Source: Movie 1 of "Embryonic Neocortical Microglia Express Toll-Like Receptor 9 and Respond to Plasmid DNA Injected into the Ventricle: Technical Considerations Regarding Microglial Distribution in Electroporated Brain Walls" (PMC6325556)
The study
The authors use in utero electroporation, a common way to put plasmid DNA into cells of the embryonic mouse brain, in CX3CR1-GFP mice, and examine where microglia (the brain's resident immune cells) are located in the cortical wall after the steps of this procedure.

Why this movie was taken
It shows microglia live in a slice from a brain given plasmid alone (label "pDNA only"), with no other reagent co-injected. Plasmid encoding Lyn-mCherry was injected into the lateral ventricle and electroporated at embryonic day 12; at day 14 the forebrain was cut coronally (350 µm, meninges kept) and cultured in collagen gel. Green: CX3CR1-GFP, microglia. Magenta: Lyn-mCherry, in electroporated neural-lineage cells. Single panel, confocal time-lapse, one image per 10 min for about 10 h; the printed clock (h:min) runs from 00:00 to 09:50. Scale bar 100 µm. The labels do not mark which edge of the wall faces the ventricle.

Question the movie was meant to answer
Where are the green cells in and around the cortical wall, and how do their positions and shapes behave over time?

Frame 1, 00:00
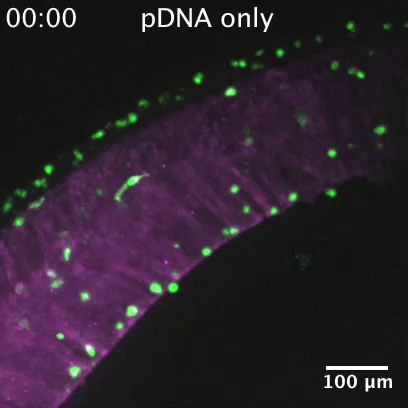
The cortical wall of an embryonic day 14 mouse brain is a layer of neural progenitors and young neurons patrolled by microglia, immune cells of yolk-sac origin. Progenitors span the wall with radial fibres, divide mainly at the ventricle and send neurons outward. In undisturbed embryos, microglia at this age are sparse, mobile and mostly scattered through the wall. The movie asks where they sit and how they behave two days after plasmid entered through the ventricle; foreign DNA, the electric pulse or dying cells could plausibly attract them.

The smooth concave edge is almost certainly the ventricular surface: Lyn-mCherry-labelled fibres run in from it, while the GFP-positive cells strung along and just outside the opposite, convex side fit macrophages of the retained meninges.

GFP-positive cells are already unevenly placed. About ten rounded, process-poor cells line or nearly touch the ventricular surface, and one bright round cell straddles its lumen side. CX3CR1-GFP also marks intraventricular macrophages, which normally cling to this surface (PMC11457502), so I call these cells microglia without proof. Others lie deeper, mostly compact, but one, about 60 µm long, is stretched out with a process at each end, a shape typical of migration. Several bodies carry both signals, perhaps engulfed Lyn-mCherry material, though overlap in depth could look the same. Only later frames can show whether the surface cells are arriving, leaving or staying.

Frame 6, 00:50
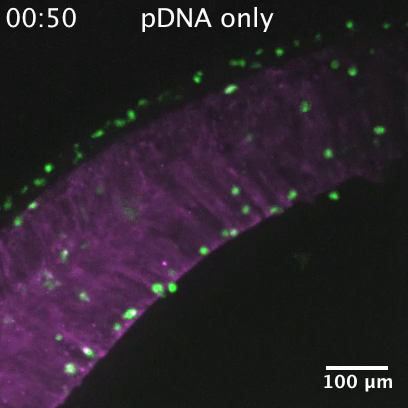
The microglia are splitting into two behaviours: cells within the wall roam, while those at the ventricular surface mostly hold their place. The stretched cell is still about 55 µm long at 00:10, yet by 00:20 only a blurred, fading glow about 14 µm wide remains near one of its ends, shifting slightly toward the ventricle. It has probably crawled out of the focal plane of this thick slice within one interval; death seems less likely, as no bright fragments appear. Another mid-wall cell moves about 20 µm toward the meninges and sharpens as it goes.

The surface cells stay within about a body width of where they began, including the round one on the lumen side. They are not inert: one protrudes and withdraws a short tail, and others lengthen along the surface. Something there, perhaps adhesion or debris, may be holding them. In two near-surface cells the Lyn-mCherry patch stays with the body, favouring engulfed material over chance overlap.

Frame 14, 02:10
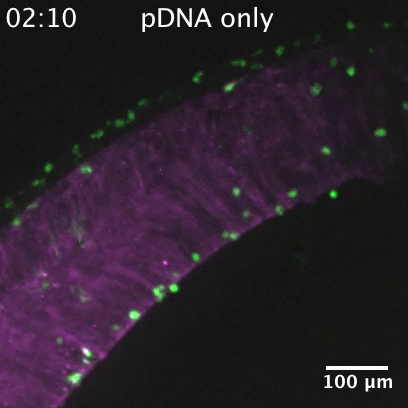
Microglia keep moving both in the wall and close to the ventricle. A Lyn-mCherry-carrying cell near the surface had edged about 8 µm deeper by 00:50; at 01:10 it pushes out a second lobe toward the ventricle, and by 01:20 its whole body has followed, a step of about 15 µm, after which it stays. This is lobe-first crawling that mostly regains lost ground, so it shows mobility around the surface more than recruitment from deep in the wall.

The blurred glow noted earlier is most likely the same stretched cell, alive: it slides some 80 µm sideways through the wall by 01:30, then mostly lingers there while changing shape. Another cell creeps about 30 µm toward the meninges, so there is no uniform pull to the ventricle. A cell also appears at the outer border by 02:00, probably from another depth.

Surface cells remain confined but active. One shifts about 15 µm along the ventricular edge, and another turns from compact to lobed around 02:00, perhaps probing or handling debris. Beside a second Lyn-mCherry carrier, a faint body begins to brighten from about 01:40. The meningeal cells barely move, so slice drift cannot explain these paths.

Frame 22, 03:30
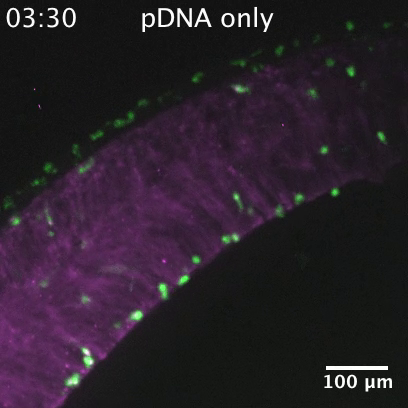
The ventricular microglia are being held at the surface without being immobile, and the group gains a visible member. Beside one Lyn-mCherry carrier, the faint body that had been brightening becomes a full microglia by 02:20, with its own Lyn-mCherry patch, and stays in contact. The carrier keeps its size, so this is probably a cell moving in from another depth, not a division.

In another touching pair, the lobed cell rounds up by 02:40, then both extend processes around 03:00, one along the ventricular edge. By 03:30 that cell has moved about 20 µm the same way, mostly in the last 10 minutes, as if it probed first and then pulled its body after. The surface therefore seems to permit lateral crawling, probably through adhesion to progenitor endfeet, though the label cannot show this.

Within the wall, a round cell stretches radially toward the ventricle by 03:20, parallel to the Lyn-mCherry-labelled fibres, suggesting contact guidance; its body has barely advanced, so this is not yet an arrival. A cell beneath the meninges instead travels about 17 µm parallel to the outer border. The blurred cell fades, and a similar glow appears deeper by 03:20; I cannot tell whether it is the same cell.

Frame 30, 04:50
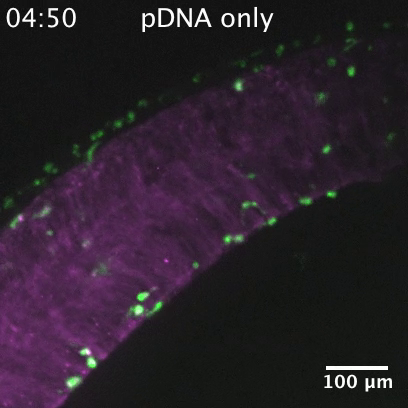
Microglia at the ventricular surface are now gathering around the bright neighbour that carries Lyn-mCherry material and has itself hardly moved. One reaches toward it by 04:00, then draws its body over by about 04:20, ending slightly deeper in the wall. Another stays put until about 04:00, then stretches and slides some 60 µm along the ventricular edge, mostly after 04:10. A third, faint near-surface cell closes in by about 25 µm by 04:30. Such directed approach suggests a local cue, perhaps a dying cell or a signal from that microglia, but chance meeting is possible.

Traffic in the wall runs both ways. The radially stretched cell draws its body up about 17 µm toward the ventricle by 04:00 and rounds up without arriving; from 04:30 it sends a thin, arching process toward a surface microglia. Next to it, a faint cell that sat about 25 µm above the surface travels roughly 55 µm outward between 03:30 and 04:20.

At the outer border, a cell lengthens from just inside the wall toward the meningeal row and spans the border by 04:20, possibly crossing it, while its meningeal neighbours stay nearly still. The wall is also thickening: part of its ventricular edge has advanced about 8–15 µm into the lumen since about 02:00, carrying the surface cells with it.

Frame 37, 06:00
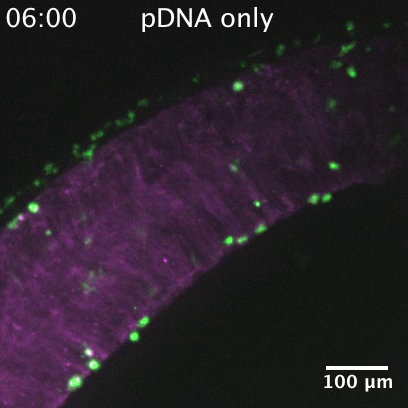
The gathering at the ventricular surface proves transient. The three bright cells, and a fourth that brightens beside them, crowd together and extend processes from 05:00 to 05:20. Then the Lyn-mCherry-laden carrier all but disappears: about 16 µm wide at 05:20, it is a compact 10 µm double-labelled ball at 05:30 and only a speck from 05:40. A cell sinking out of focus should blur and spread, so this suggests that it died or crept away leaving its load behind; microglia dying after engulfing debris are known in zebrafish (PMC11524473). A blurred glow recedes into the wall meanwhile, perhaps a neighbour, perhaps the carrier itself. By 06:00 two compact cells without a Lyn-mCherry-bright core lie on the edge.

Elsewhere on the surface, one small cell fades, while two others close their gap from about 40 to 20 µm. Above them, a wall cell advances some 30 µm toward the ventricle.

Near the meninges, a Lyn-mCherry-carrying cell reaches its neighbour by about 05:10, retracts, then rounds up about 15–18 µm closer to the pial border. The possible pial crosser compacts at the border's outer face, about 15 µm outward of its 03:30 position, so crossing is likely though depth could mislead.

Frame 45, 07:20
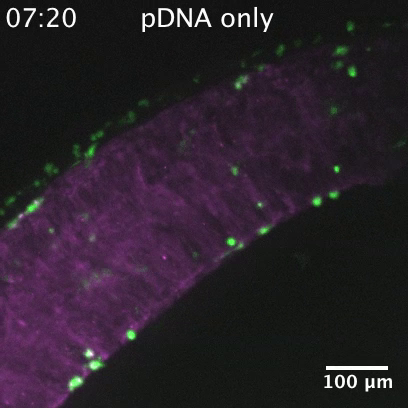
A microglia leaves the ventricular surface for the lumen, the first clear departure in this movie. The upper cell of the pair left after the gathering stretches along the edge into a constricted, two-lobed shape at 06:10. By 06:30 it is a dimmer, rounder body just outside the wall, and it fades until it is almost gone by 06:50. It probably let go and drifted or crawled out of focus; macrophages on this surface are known to detach from sliced pallium unless it is embedded in agarose (PMC11457502). Death cannot be excluded, but no scattered fragments appear. Its partner stays round and attached, so the surface group can lose members while others hold.

Elsewhere along the ventricle, one small cell flattens into a thin tail by 07:20, and the pair that had drawn together separates again to about 30 µm. The wall cell above them rounds up without arriving.

Beneath the meninges, two round microglia carrying Lyn-mCherry change shape. One lengthens along the pial border toward its neighbour, showing that a likely phagocytic cell can resume probing. The other, a smooth sphere until 06:40, elongates at 06:50 and by 07:20 has a second body beside it. Division is possible, though the second body is faint at first, so a cell rising into focus could look the same.

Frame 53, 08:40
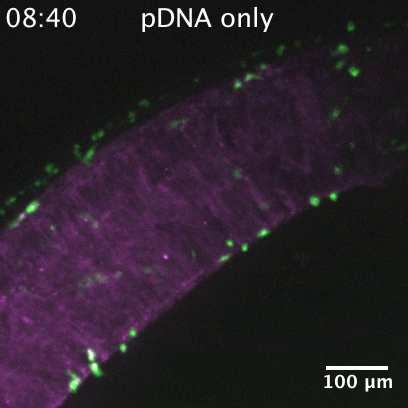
Microglia at the ventricular surface are dividing, so the group there grows by local proliferation as well as arrival. The round partner left behind after the earlier departure is still a single sphere at 07:40, elongates by 07:50 and becomes two smaller, touching cells by 08:00; by 08:40 the daughters, which share its GFP about equally, lie about 29 µm apart along the ventricular edge. Its long roundness beforehand fits preparation for division. A second bright round cell, beside the one with the thin tail, follows nearly the same course: two smaller, dimmer bodies replace it by 07:50 and are about 25 µm apart by 08:40. Chromosomes are unlabelled, but rounding followed by equal splitting strongly suggests mitosis. Two touching cells pulling apart is less likely, particularly for the isolated first cell.

Beneath the meninges, the former sphere is two bodies of nearly equal GFP from 07:30, together about as bright as before, so it too probably divided. Proliferation is therefore not confined to the ventricle, and since embryonic microglia are known to proliferate, it does not by itself show a response to plasmid.

The tailed cell compacts and stays on the surface, while the Lyn-mCherry-carrying neighbours farther along remain there, changing shape.

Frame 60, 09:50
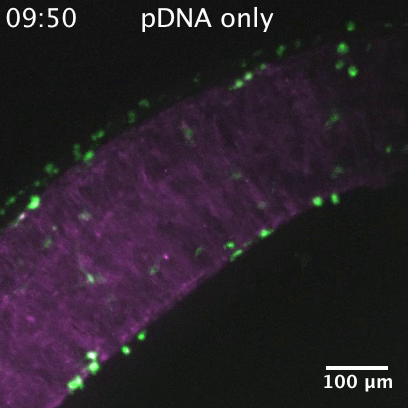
Ventricular microglia end the movie as a persistent but changing population: about ten cells still line the surface, as at the start, despite arrivals, losses and probable divisions. The first presumed daughters stay separate and round, now about 34 µm apart and slightly on the lumen side of the edge, as expected of two independent cells. At the second site one of the small bodies vanishes between 08:50 and 09:00, and a neighbour lies flattened along the edge; I cannot tell whether the missing body left focus, died or merged with another signal. The presumed daughters beneath the meninges are still there, about 20 µm apart.

Surface cells also probe inward. A microglia in the Lyn-mCherry-carrying cluster holds a thin, roughly 50 µm process into the wall at 09:10–09:20, withdrawn soon after, while the cluster stays put. Deeper, a blurred branched cell sharpens, extends a process toward the pia by 09:20, retracts it by 09:40 and extends a finer one by 09:50, its body barely moving: surveillance rather than migration.

The wall has thickened beneath these cells, its ventricular edge lying some 15–28 µm further into the lumen than at 00:00 along much of the field, so surface cells have kept station on a moving tissue. Without an unelectroporated control, the movie cannot say what holds cells at the ventricle.

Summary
Microglia patrol the embryonic cortical wall, and here two populations behave differently. About ten compact, process-poor cells line the ventricular surface from 00:00 to 09:50, while others wander deeper, changing between round, stretched and branched shapes. One stretched cell slid about 80 µm by 01:30. The meningeal cells, probably macrophages, mostly stay almost still, so slice drift does not explain the movement.

The surface group turns over. A near-surface cell steps about 15 µm back to the edge by 01:20, and a second Lyn-mCherry-carrying cell appears there by 02:20. Others crawl along the edge. Three or four gather around a Lyn-mCherry-laden cell near 05:00; that cell shrinks to a speck by 05:40 and the rest separate. One moves to the lumen side and fades at 06:30–06:50. Its partner becomes two bodies by 08:00, probably by division. A Lyn-mCherry-carrying cluster stays throughout, still sending out processes. The surface probably offers adhesion or a local cue that keeps cells nearby without immobilising them, although nothing labelled here identifies it. The wall also thickens, its ventricular edge advancing 15–28 µm along much of its length.

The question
The movie answers the descriptive question clearly within its focal plane. GFP-positive cells occupy the meninges, are sparse within the wall and are concentrated along the ventricular surface (00:00 and 09:50). Surface cells are mostly compact and stay along that edge, despite crawling, gathering (04:50), losses and probable division (07:20–09:50). Wall cells move and reshape more freely, some toward the ventricle and some outward (about 55 µm by 04:20), without a general march.

It answers only partly why they are there. The accumulation already exists at 00:00, so its formation was not filmed. With no unelectroporated, saline or plasmid-free comparison, plasmid, electric pulse, injection and slicing cannot be separated. The companion slice given the TLR9 antagonist ODN 2088 starts with a similar density on the surface (about 1.4 cells per 100 µm, against 1.2 here) but more cells in the adjoining wall; one slice each cannot settle the effect. CX3CR1-GFP does not separate microglia from intraventricular macrophages, which cling to the same surface (PMC11457502). Cells leaving focus also limit counts.

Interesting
1. Surface microglia also line wall with little Lyn-mCherry, and some remain there from 00:00 to 09:50. The attraction may therefore not require successful electroporation; plasmid in the lumen could reach the whole surface. Position is clear, cause uncertain. In other work, full electroporation activated cortical microglia, and pulses alone also raised the activation marker Cd45 (PMC5998590). Test: compare plasmid injection without pulses, pulses without plasmid, and saline.

2. Several microglia keep Lyn-mCherry patches as they move, suggesting they engulfed pieces of electroporated cells, and the most heavily loaded one collapses at 05:20–05:40. I am moderately sure of the uptake, less of the death; direct transfection, depth overlap or loss of focus remain possible. Apoptosis did not rise in the cortex after electroporation in one study (PMC5998590), so the source need not be dying cells. Test: three-dimensional imaging with CD68 and cleaved caspase-3 staining, and a neural-restricted reporter.

3. A rounded surface microglia apparently divides at 07:50–08:00, and its presumed daughters end slightly on the lumen side; a second surface cell and one beneath the meninges probably divide between about 07:00 and 08:00. Local proliferation could sustain the surface group but is not special to it. Division is likely at the first site, less certain at the others; release into the lumen is less certain still. Test: image a histone reporter in microglia through depth, and compare phospho-histone H3 at the surface and deeper, with and without plasmid.

